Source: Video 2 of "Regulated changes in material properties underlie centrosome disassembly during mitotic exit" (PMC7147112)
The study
The authors use FLUCS, in which a rapidly scanned 1,455-nm infrared laser drives local flows in the cytoplasm, to push on centrosomes inside living one-cell C. elegans embryos. They ask how the mechanical properties of the pericentriolar material (PCM), the protein mass around the centrioles, compare between stages of mitosis and which proteins set them.

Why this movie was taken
It is the prometaphase example in a set of embryos treated at different mitotic stages. No mutation, RNAi or drug is mentioned for it. Green is GFP::SPD-5 according to the caption (the main text names mMaple::SPD-5), the main PCM scaffold protein; magenta is mCherry::histone H2B, marking DNA. Grey appears to be bright field. Single panel, single confocal plane. High flow (40 mW) is aimed at one centrosome; the methods give one-way scans at 1.5 kHz, 30 µm long, on a stage cooled to 17°C. Frames are about 2 s apart; the printed clock runs from 00:00 to 02:00 (min:s). When the flow is on, its direction and the scale are not stated.

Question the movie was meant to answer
What, if anything, happens to the shape, integrity and position of a prometaphase centrosome when strong flow is applied to it?

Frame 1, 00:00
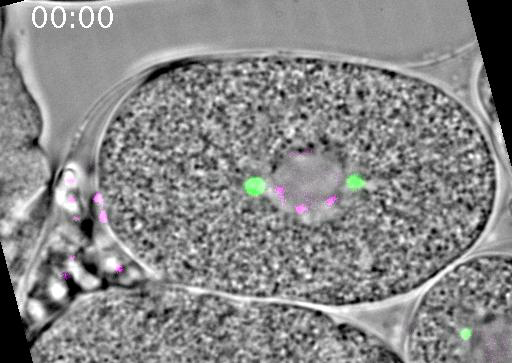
This one-cell C. elegans embryo is entering mitosis, with its two centrosomes on opposite sides of the nuclear region and already lying along the cell's long axis. Each centrosome is a pair of centrioles embedded in PCM, a mass built on a SPD-5 scaffold. In other work, this scaffold grows through mitotic entry with PLK-1 and SPD-2, recruits tubulin and microtubule nucleators, and must withstand microtubule pulling forces before it is dismantled after anaphase. Here FLUCS will push on one centrosome with cytoplasmic flow, testing whether its prometaphase PCM holds together, deforms or is simply carried along.

The SPD-5 signal forms two compact masses, one nearly round and the other slightly tapered away from the nucleus. That taper could be natural or an early effect of flow, since the laser timing is not given. H2B marks condensed chromosomes as separate clumps around the edge of a smooth area that still excludes yolk granules, so they have not yet gathered on a metaphase plate. This fits prometaphase, although one plane cannot show whether the nuclear envelope has become permeable. Two H2B spots at one end of the embryo are probably polar bodies, which would make that end anterior.

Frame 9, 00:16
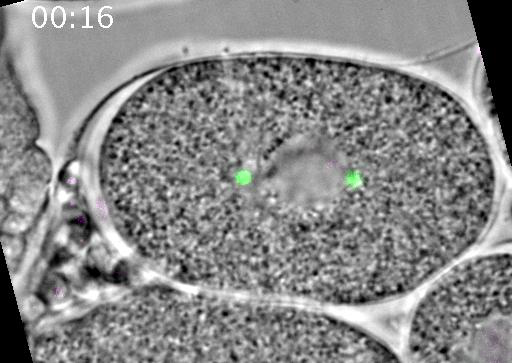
Both centrosomes still have a compact PCM, with no SPD-5 strands or fragments pulled from either one. The anterior centrosome's SPD-5 signal fades from 00:06, almost vanishes at 00:10–00:12, then returns by 00:14 as a small, round mass. Such a quick recovery argues against the scaffold dissolving and rebuilding. Until 00:10 the posterior PCM stays bright and the nuclear region hardly changes, so the anterior centrosome itself probably moved in depth before the whole plane changed between 00:10 and 00:14. It returns about a quarter narrower than at 00:00, while the posterior mass in the same plane is not reduced; an off-centre section is the simplest reason, but some loss of outer SPD-5 cannot be excluded. With the focus changed, lost H2B does not mean the chromosomes have moved or decondensed.

After 00:10 the anterior centrosome shifts away from the nuclear region while the posterior one barely moves. Yolk granules between it and the anterior cortex, nearly still at the start, now also drift anteriorly. Flow could be carrying it as a unit, though a centrosome pulled by microtubules would also drag cytoplasm. The posterior PCM lost its taper and looked round by 00:08, so the early taper was probably a focus effect. The nuclear region still excludes yolk granules, consistent with prometaphase.

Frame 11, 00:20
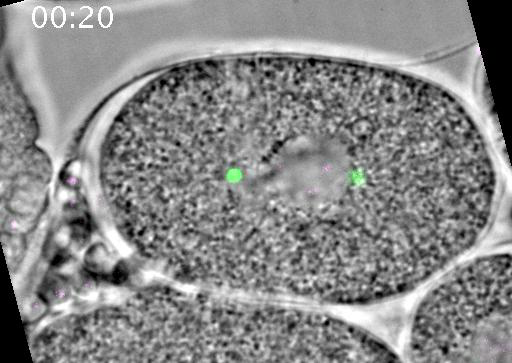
The anterior centrosome is being moved as one intact body. Its SPD-5 mass travels steadily away from the nuclear region, by a similar step in each 2-s interval, and stays round with no tail or shed fragments. The posterior centrosome shifts only slightly the other way, so most of the growing separation comes from the anterior one. This one-sided motion strengthens the case for flow aimed at the anterior centrosome, although stronger microtubule pulling on that side remains possible. Either way, its prometaphase scaffold shows no visible yielding so far.

The smooth, granule-poor region now narrows into a tapered extension trailing toward the moving centrosome. Probably the centrosome is still linked to the nuclear envelope or early spindle and draws this material along, but flow could also displace it directly.

The posterior SPD-5 signal becomes dimmer and patchier, more likely from leaving focus than from disassembly. The sparse, flickering H2B signal cannot show whether chromosomes are congressing.

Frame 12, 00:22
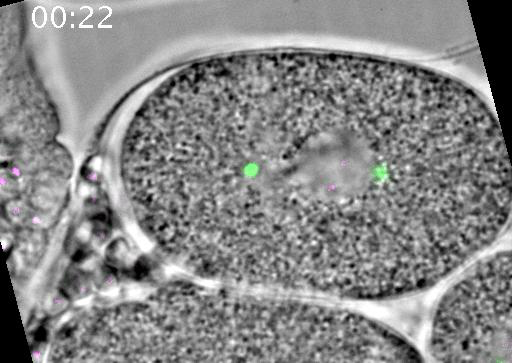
The anterior centrosome keeps moving away from the nuclear region as a single body. The whole field, with neighbouring embryos and polar bodies, slid together during this interval, so that large shift comes from the stage or image registration, not from cytoplasmic flow. Measured against its own cell outline, the anterior SPD-5 mass advances only a little further toward the anterior cortex, still round and without a tail or fragments. Its prometaphase scaffold is therefore still holding together.

The distance between the centrosomes grows again. The posterior one may also move slightly outward, which weakens the one-sided case for flow and leaves room for microtubule pulling on both asters, but the step is close to measurement error.

The anterior PCM now seems a little further ahead of the granule-poor extension. Any link to the nuclear region may be stretching or lagging rather than being towed rigidly. The posterior SPD-5 signal stays ragged but does not spread, giving no clear sign of disassembly.

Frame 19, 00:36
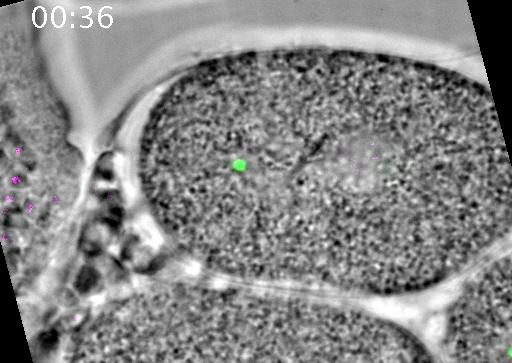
The anterior centrosome keeps moving toward the anterior cortex and away from the nuclear region, and its PCM still holds together. Measured against surrounding structures, which drift together at the end, it gains about 6% of the cell length over these 14 s while the posterior centrosome stays near its place to 00:30. From 00:32 the yolk granules just ahead of and behind the anterior centrosome also stream anteriorly, faster than granules elsewhere in the cell, so the imbalance favours local flow. A pulled centrosome would drag some cytoplasm too, so asymmetric microtubule pulling is not excluded.

The anterior SPD-5 signal fades until it is almost gone at 00:30, when the posterior one is at its brightest; by 00:32 the plane has changed, the anterior mass is bright and compact, and the posterior one has almost disappeared. This exchange shows two centrosomes at different depths, not PCM turnover. The surroundings changed only gradually before the jump, so the anterior centrosome was probably being carried out of plane.

At 00:30 a second yolk-poor area lies between the anterior centrosome's position and the nuclear region, with an H2B spot where the two meet; it may be aster material. By 00:32 the tapered extension is no longer visible and a dark oblique streak, perhaps nuclear envelope or granules at its edge, lies beside the nuclear region. The centrosome may have lost its close link to the nucleus, but the new plane could hide one. Faint scattered H2B shows no clear plate.

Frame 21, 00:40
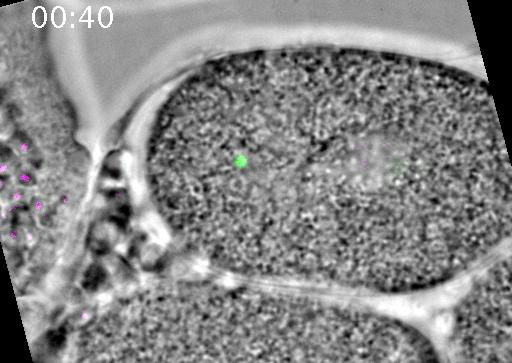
The anterior centrosome keeps advancing toward the anterior cortex as a unit. The embryo and its neighbours drift together the opposite way, hiding much of this motion, but measured against the cell outline the SPD-5 mass gains nearly 1% of the cell length in each 2-s interval. Yolk granules on the same axis, both ahead of and behind it, travel the same way more slowly, while those near the nuclear region and toward the side cortex move less. The nuclear region stays nearly fixed within the cell, so the gap between it and the anterior centrosome widens. In untreated embryos the spindle poles normally stay close to the chromosomes at this stage, and the spindle later shifts posteriorly. This long anterior excursion within a moving strip of cytoplasm therefore fits flow better than ordinary cortical pulling.

The PCM dims slightly by 00:40 but stays compact and near-round, without a tail or shed pieces. The surrounding structures keep nearly the same focus, so the centrosome is probably drifting in depth rather than losing SPD-5. Its scaffold, probably still cohesive at this stage, seems to pass the load to the whole centrosome rather than yield. The oblique streak beside the nucleus shortens and breaks up, but no visible tether follows the centrosome. The posterior SPD-5 signal remains too faint to judge.

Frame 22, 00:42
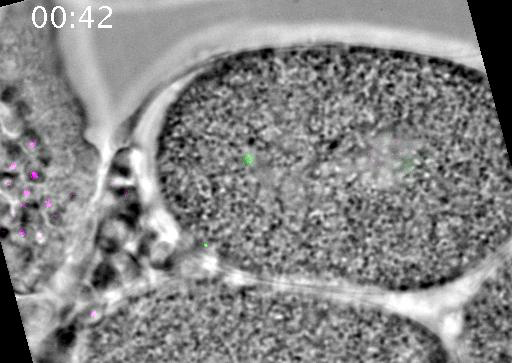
The anterior centrosome advances less within the cell over these 2 s than before. Most of its apparent motion is shared with the anterior cortex and neighbouring structures, so the whole field drifted, and what remains is close to measurement error. Its separation from the posterior centrosome is nearly unchanged. Granules on its axis slow at the same time but still creep anteriorly, so the flow may have weakened for a moment, although tethering and astral microtubule forces could add to the slowing; one interval cannot establish a stall.

The anterior SPD-5 mass dims and its edge looks slightly ragged, while the posterior one becomes a little easier to see as a faint patch. The surrounding structures look almost unchanged in focus, so the anterior centrosome is probably moving out of the plane in depth rather than losing scaffold; the ragged edge is not yet evidence of yielding. A tiny speck in the SPD-5 channel appears at the cell's anterior edge, too far away and without a connecting trail to be a convincing PCM fragment. H2B in this embryo remains too faint to judge chromosome alignment.

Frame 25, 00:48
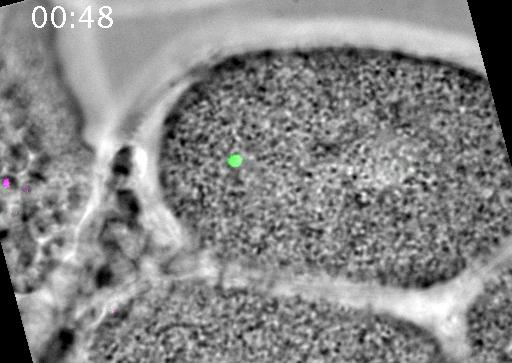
The anterior centrosome is still moving toward the anterior cortex as one piece, so the near-halt in the last note was a brief pause or a measurement effect, not a stall. The cell outline and nuclear region now stay nearly in place, so the widening gap between nucleus and centrosome is real movement within the cell. The largest step comes between 00:44 and 00:46, just as the focus shifts, so that apparent burst of speed may be partly a change of plane. Sustained one-sided transport still fits flow best.

By 00:46 the anterior SPD-5 mass turns from dim and ragged to bright, compact and near-round, far too fast for scaffold regrowth. The ragged edge was therefore a focus effect, and the prometaphase PCM still shows no tail or fragments. The posterior SPD-5 signal disappears at the same moment, supporting different depths for the two centrosomes. The isolated speck is gone by 00:44, so it was probably noise rather than shed PCM.

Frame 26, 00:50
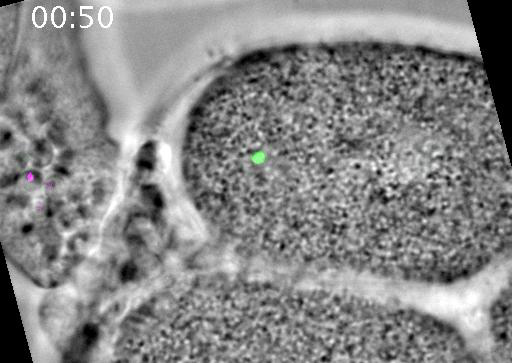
The anterior centrosome makes no measurable advance within the cell over these 2 s. Its SPD-5 mass shifts by nearly the same amount and direction as the cell edge, nuclear region and neighbouring structures, so this large displacement belongs to the stage or image registration. Cytoplasmic flow would move the centrosome relative to the cell outline. Granules on its axis still seem to creep anteriorly, more slowly than before, so the flow has probably weakened around it rather than ended. An earlier near-halt proved brief, so this one may also be only a pause; a stage move that put the centrosome off the laser line, or a balance with microtubule forces, could explain it.

The PCM stays bright and compact. Its outline is slightly less even, but without a tail or detached pieces, so there is still no convincing yielding of the prometaphase scaffold.

The H2B spots now visible sit in neighbouring granular material well beyond this embryo's edge. They are not the two spots seen pressed against the embryo's end at 00:00, so they do not weaken the anterior label. No H2B is visible in this embryo, leaving chromosome alignment unknown.

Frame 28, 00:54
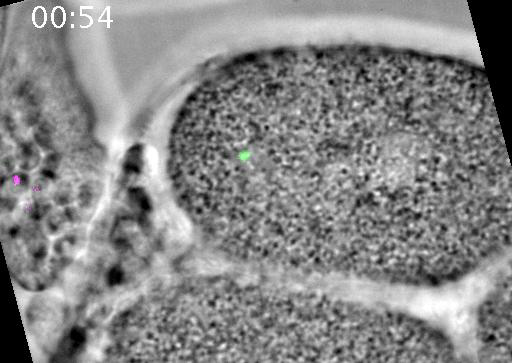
The anterior centrosome has stopped advancing toward the anterior cortex and instead makes a small sideways step across the long axis, away from the adjoining embryo. Most of this step comes by 00:52, while the surrounding structures stay still, so it is motion within the cell. By 00:54 the centrosome has almost the same distance to the anterior cortex as at 00:48, so the lack of axial progress spans about 6 s. Granules on its axis also slow and by 00:54 nearly stop, which favours weakened flow over a balance between steady flow and microtubule forces. The field had jumped just before this pause and partly jumps back by 00:54, so the centrosome may have been moved off the laser line and then brought back. The sideways step could reflect a curved flow path or uneven aster pulling, but it is too small to choose between them.

The SPD-5 mass becomes smaller and ragged without shedding pieces or forming a tail. The surrounding structures keep the same focus throughout, so the centrosome itself is probably moving out of plane in depth, rather than the plane moving or PCM being lost, and the scaffold still appears cohesive. No H2B is visible in this embryo, so chromosome alignment remains unknown.

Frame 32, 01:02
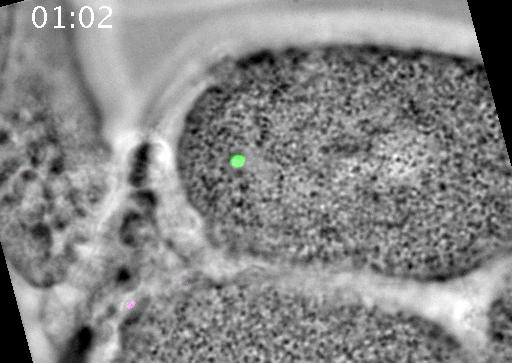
The anterior centrosome resumes its travel toward the anterior cortex, so the halt up to 00:54 was a pause rather than a lasting balance of forces. Measured against the cell edge, the SPD-5 mass gains a little by 00:56, about twice as much by 00:58, and its largest step, about 1.5% of the cell length, by 01:00, with a further 1% by 01:02. The gap to the nuclear region widens. The whole field drifts the other way at the end, masking the last step. Granules on the centrosome's axis, ahead and behind, stream anteriorly again while those elsewhere hardly move, so local flow has picked up with it. The centrosome also drifts back across the long axis, fully undoing its earlier sideways step, so that step needs no special force.

By 00:58 its PCM is again bright, compact and nearly round, as a change of plane alters the surrounding structures. The raggedness was therefore optical, and this scaffold still shows no tail or fragments after a long displacement. A small yolk-poor patch now sits on its nuclear side, possibly aster material lagging behind or a wake. The posterior PCM and this embryo's chromosomes remain out of view.

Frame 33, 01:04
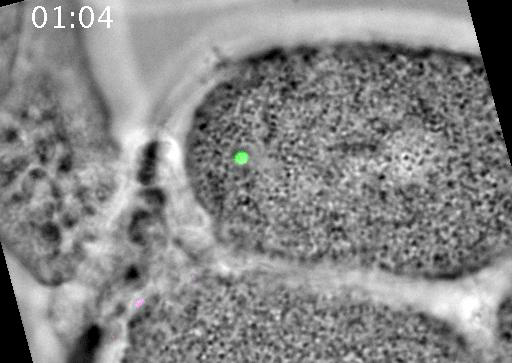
The anterior centrosome keeps advancing toward the anterior cortex, although the raw image makes it seem to move back toward the nuclear region. The cell edge, the nuclear region and the material outside the embryo all shift together by nearly three times as much as the SPD-5 mass. Relative to its own cell, the centrosome therefore gains another step of over 1% of the cell length, with no sign of a new pause. Granules along its axis move the same way at about half its speed, so the surrounding flow continues. As the gap to the cortex narrows, astral microtubules pushing on the cortex or cytoplasm crowding there might be expected to resist flow, but no slowing is visible yet.

The PCM remains bright, compact and round, without a tail or fragments, so the scaffold still carries the load as one body. The faint yolk-poor patch on its nuclear side seems to stay with the surrounding cytoplasm and fall slightly behind. That favours a wake or loosely coupled aster material over something rigidly attached, though its edges are too vague to be sure.

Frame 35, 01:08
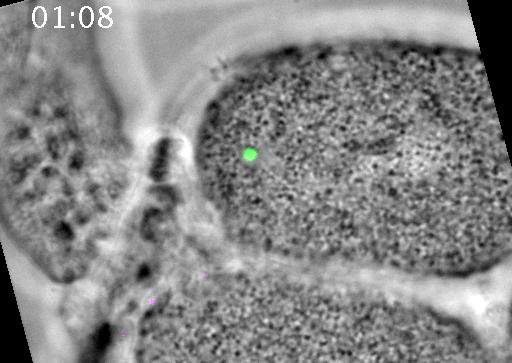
The anterior centrosome gains another small step toward the anterior cortex, then almost stops relative to its own cell. By 01:06 the SPD-5 mass holds its place while the cell edge and the material outside the embryo drift toward it, so it advances within the cell. From 01:06 to 01:08 the centrosome shifts by nearly the same amount as those structures, leaving its gap to the cortex about constant. Granules on its axis keep moving anteriorly but at about half their earlier speed, so weaker flow probably explains part of this; resistance from astral microtubules and cytoplasm squeezed against the nearby cortex could add to it. Earlier halts of similar length proved temporary, so one interval cannot establish a limit.

The PCM stays compact and nearly round, with no tail or fragments, so the scaffold still shows no visible yielding. The dark streak beside the nuclear region reappears in longer, partly doubled form, perhaps nuclear envelope edges or aligned granules brought into focus; it does not reach the centrosome. The yolk-poor patch behind the centrosome becomes harder to distinguish, which fits a transient wake better than attached material, though a focus change could also hide it.

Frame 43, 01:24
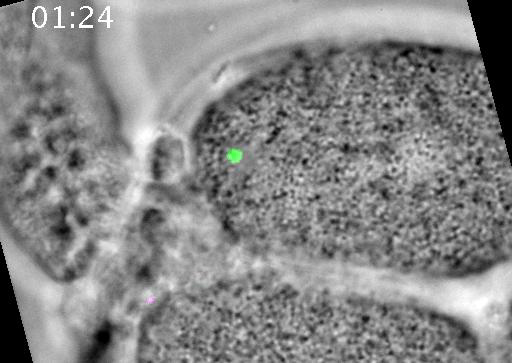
The anterior centrosome makes one more clear advance toward the anterior cortex, pauses, then moves on slowly. Measured against the cell edge, the SPD-5 mass gains most of its ground between 01:10 and 01:14. It then keeps its distance to 01:20, and gains about another 1% of the cell length by 01:24 while the surrounding structures stay nearly still, so this last gain is real motion within the cell. Yolk granules on its axis stop during the pause and drift anteriorly again with the restart. Weaker or interrupted flow therefore explains the pause better than a centrosome jammed against the cortex in steady flow, though resistance near the cortex may still limit its speed.

The PCM remains bright and compact. Its outline becomes slightly lobed by 01:22–01:24 while the focus changes in the surrounding structures, and similar unevenness earlier proved reversible, so this is not yet yielding. No tail or fragments appear.

A smooth, yolk-poor zone is visible again on the centrosome's nuclear side, now closer to the cortex. Because it has followed the centrosome, I should restore loosely coupled aster material as an explanation alongside the wake I favoured at 01:08.

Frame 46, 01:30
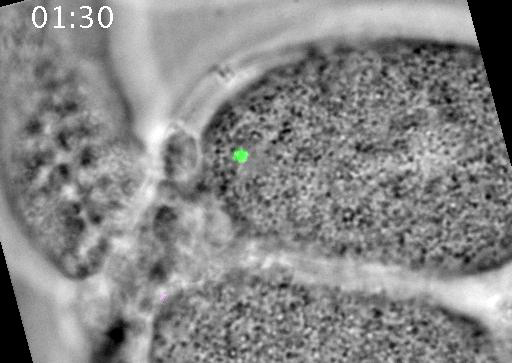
The anterior centrosome moves closer to the anterior cortex again, so the slowing up to 01:24 was not a final limit. The raw image suggests a retreat toward the nucleus, but the cell edge, nuclear region and material outside the embryo drift that way about twice as far as the SPD-5 mass. Within its own cell, the centrosome gains small steps to 01:28, then nearly holds its place to 01:30. Granules just ahead of and behind it drift anteriorly throughout, slower than at 01:00, so a weaker flow appears to continue. The uneven steps may reflect flow competing with drag and aster resistance near the cortex, or simply measurement error during the field drift; microtubule pulling is not excluded.

The PCM keeps its size and brightness. Its slightly uneven outline does not lengthen along the direction of travel, and no strand or fragment separates, so the scaffold still behaves as a cohesive body. The smooth, yolk-poor zone remains on its nuclear side, consistent with aster material moving with it, although a continually renewed wake would look similar.

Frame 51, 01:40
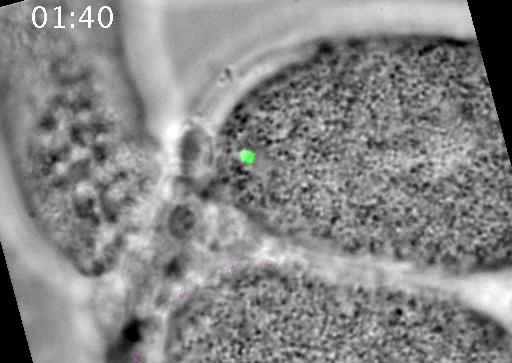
The anterior centrosome keeps moving toward the anterior cortex, closing roughly a quarter of its remaining gap in these 10 s, so proximity to the cortex has not yet stopped it. The SPD-5 mass gains ground in small steps to 01:36, seems to slip back toward the nuclear region at 01:38, then more than regains that loss by 01:40 as the whole field shifts. The yolk granules around it do not slip back, and slip and shift are nearly matched, so the slip is probably an offset between sequentially recorded channels rather than elastic recoil or a pull from the nuclear side. Some of the earlier stop-and-go may share this cause. Granules on its axis stream anteriorly to 01:34, then slow, so the flow seems to be fading.

The PCM looks slightly uneven at 01:34–01:36, but its length stays within about 1.2 times its width, as throughout its journey, so no real flattening is established. It has no tail or fragments. The scaffold remains cohesive, and the granule-poor nuclear region stays behind, so the centrosome is not carrying the nucleus with it.

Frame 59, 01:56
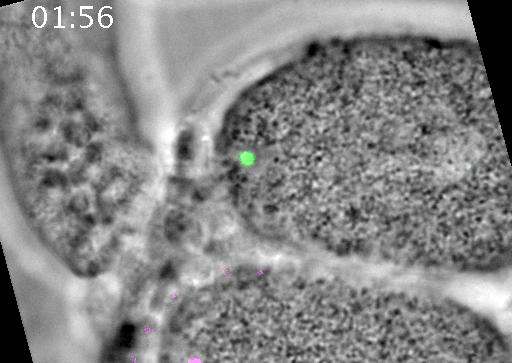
The anterior centrosome's advance has stopped, the longest hold so far, and the cytoplasm around it has stopped with it. Yolk granules ahead of and behind the centrosome, which streamed anteriorly during its travel, now show no lasting movement within the cell. The flow has therefore probably been switched off or is too weak to see, rather than pressing the centrosome against astral microtubule resistance, although flow also has to stagnate close to the cortex. Over 16 s the SPD-5 mass shifts back and forth slightly relative to the cell edge and the material outside the embryo; its net drift toward the nuclear region is about 1% of the cell length, hardly more than this jitter. If the flow is off, this lack of clear recoil means no strong elastic tether is pulling the centrosome home.

The PCM remains compact and becomes rounder and slightly broader by 01:56 as focus shifts. After nearly two minutes its scaffold shows no tail or fragments. The yolk-poor zone persists on its nuclear side although the centrosome and the cytoplasm have halted, favouring aster material over a simple wake. The H2B spot appearing in the neighbouring embryo says nothing about this embryo's chromosomes, which remain unseen.

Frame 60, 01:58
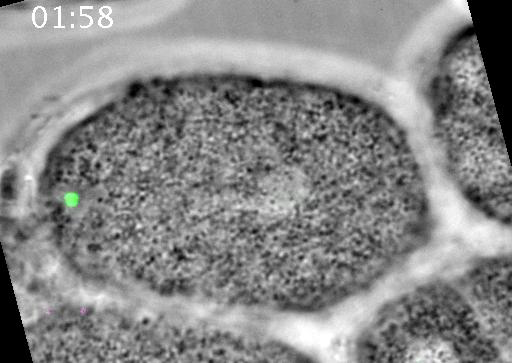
The anterior centrosome holds its place beside the anterior cortex, extending the halt by another 2 s. The field jumps a long way, but the SPD-5 mass moves with the cell edge and the material outside the embryo to within measurement error, so this is a stage or registration shift. The centrosome neither advances nor recoils, consistent with flow that has already ceased and no strong restoring pull.

With both ends of the embryo in view, the displacement is clear: the centrosome lies within about a tenth of the cell length from the anterior edge, about half a cell length from the granule-poor nuclear region. That region remains in the middle to posterior part of the cell, so the centrosome appears to have largely uncoupled from it. The PCM is still compact, without tail or fragments. No furrow is visible; the posterior PCM and this embryo's chromosomes cannot be resolved.

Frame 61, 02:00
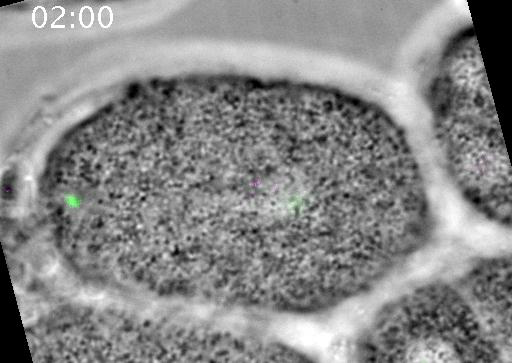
The anterior centrosome has been pushed away alone, leaving the chromosomes and its partner behind. A shift of focus brings the posterior SPD-5 signal back at the far edge of the granule-poor region, with faint H2B spots just anterior to it. The posterior centrosome lies only about a tenth of a cell length from this DNA, the anterior one nearly half. This strengthens the case for one-sided flow, and shows that the posterior SPD-5 had left the plane rather than disassembled. The sparse H2B shows no plate, so alignment remains unknown.

The anterior centrosome stays beside the cortex without measurable recoil, and the yolk granules around it are still. Its SPD-5 mass looks smaller and slightly oblique as focus changes, which earlier proved reversible; no tail or fragments appear. Over two minutes, this prometaphase scaffold moved as a cohesive body, though mild deformation cannot be excluded. H2B in a small body just beyond this end may mark a polar body, which agrees with the anterior label.

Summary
In mitosis, a SPD-5 scaffold holds the PCM together around the centrioles, and microtubules link each centrosome to chromosomes and cortex. At 00:00 the centrosomes flank a granule-poor nuclear region with unaligned chromosomes. From about 00:10 the anterior centrosome moves away alone, often at about 1% of cell length per 2 s. Its distance from the anterior edge falls from about 39% of cell length to 23% at 00:40, 19% at 00:54 and 9% at 01:30, then settles near 7–8% from about 01:40 to 02:00. The posterior centrosome is near 65% at both start and end, so the separation more than doubles, from about 25% to 58%.

Yolk granules report the flow. On the centrosome's axis they are still at first, move anteriorly ahead of it from about 00:14, stream both ahead and behind while it travels, slow or stop in the pauses near 00:54 and 01:14–01:20, and halt from about 01:40, when the centrosome halts. From 00:20 to 01:56 the centrosome stays almost fixed in the image while the cell slides past, so the operator probably moved the stage to keep it under the laser. Pauses I attributed to aster resistance are better explained by interrupted flow or repositioning. The centrosome also dims several times while its surroundings change little in focus, so it was probably carried in depth too.

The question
The movie answers position clearly, integrity fairly well and shape only partly. The prometaphase centrosome is displaced by nearly a third of the cell length (compare 00:00, 00:40, 01:30 and 02:00) without visible fragmentation, tail or lasting stretching, so its scaffold appears cohesive enough to be carried as one body. The assay can show yielding: in the study's anaphase example at the same stated power, a piece of SPD-5 separates from the anterior PCM by 00:16. Here the mass stays near-round, but from 00:14 onward it is about a quarter narrower than at 00:00 and never regains that width through several refocusings. An off-centre section or some loss of outer SPD-5 could explain this. Flow is the likeliest cause of the displacement because the surrounding cytoplasm moves and stops with the centrosome; but the granules move more slowly than the centrosome, a pulled aster would also drag them, and laser timing and an untreated control are not shown. One stage alone cannot show how PCM mechanics change or which proteins set them.

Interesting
1. The nuclear region and posterior centrosome stay near their original positions although the partner is removed. Granules there move much less, so the flow is local; the remaining aster and its chromosome links may also hold them. Position: fairly sure; cause: unsure. Test: repeat after microtubule depolymerisation, with flow tracers.

2. The anterior centrosome shows no clear recoil during its final 20-s hold, although the cytoplasm around it has stopped flowing, and no visible tether joins it to the DNA. Its link to the nucleus or spindle has probably broken, or any return is slower than this. Moderately sure of the hold and of the stopped flow, unsure of detachment. Test: image tubulin and a nuclear envelope marker, record laser timing, and watch longer after shut-off. Following H2B would show whether the chromosomes ever align.

3. A yolk-poor zone often lies on the moving centrosome's nuclear side and persists after centrosome and granules halt. It could be aster microtubules or membrane excluding yolk, or a flow wake that has not yet refilled. Low confidence, because focus changes. Test: image tubulin, ER and yolk in z-stacks during flow and after shut-off.

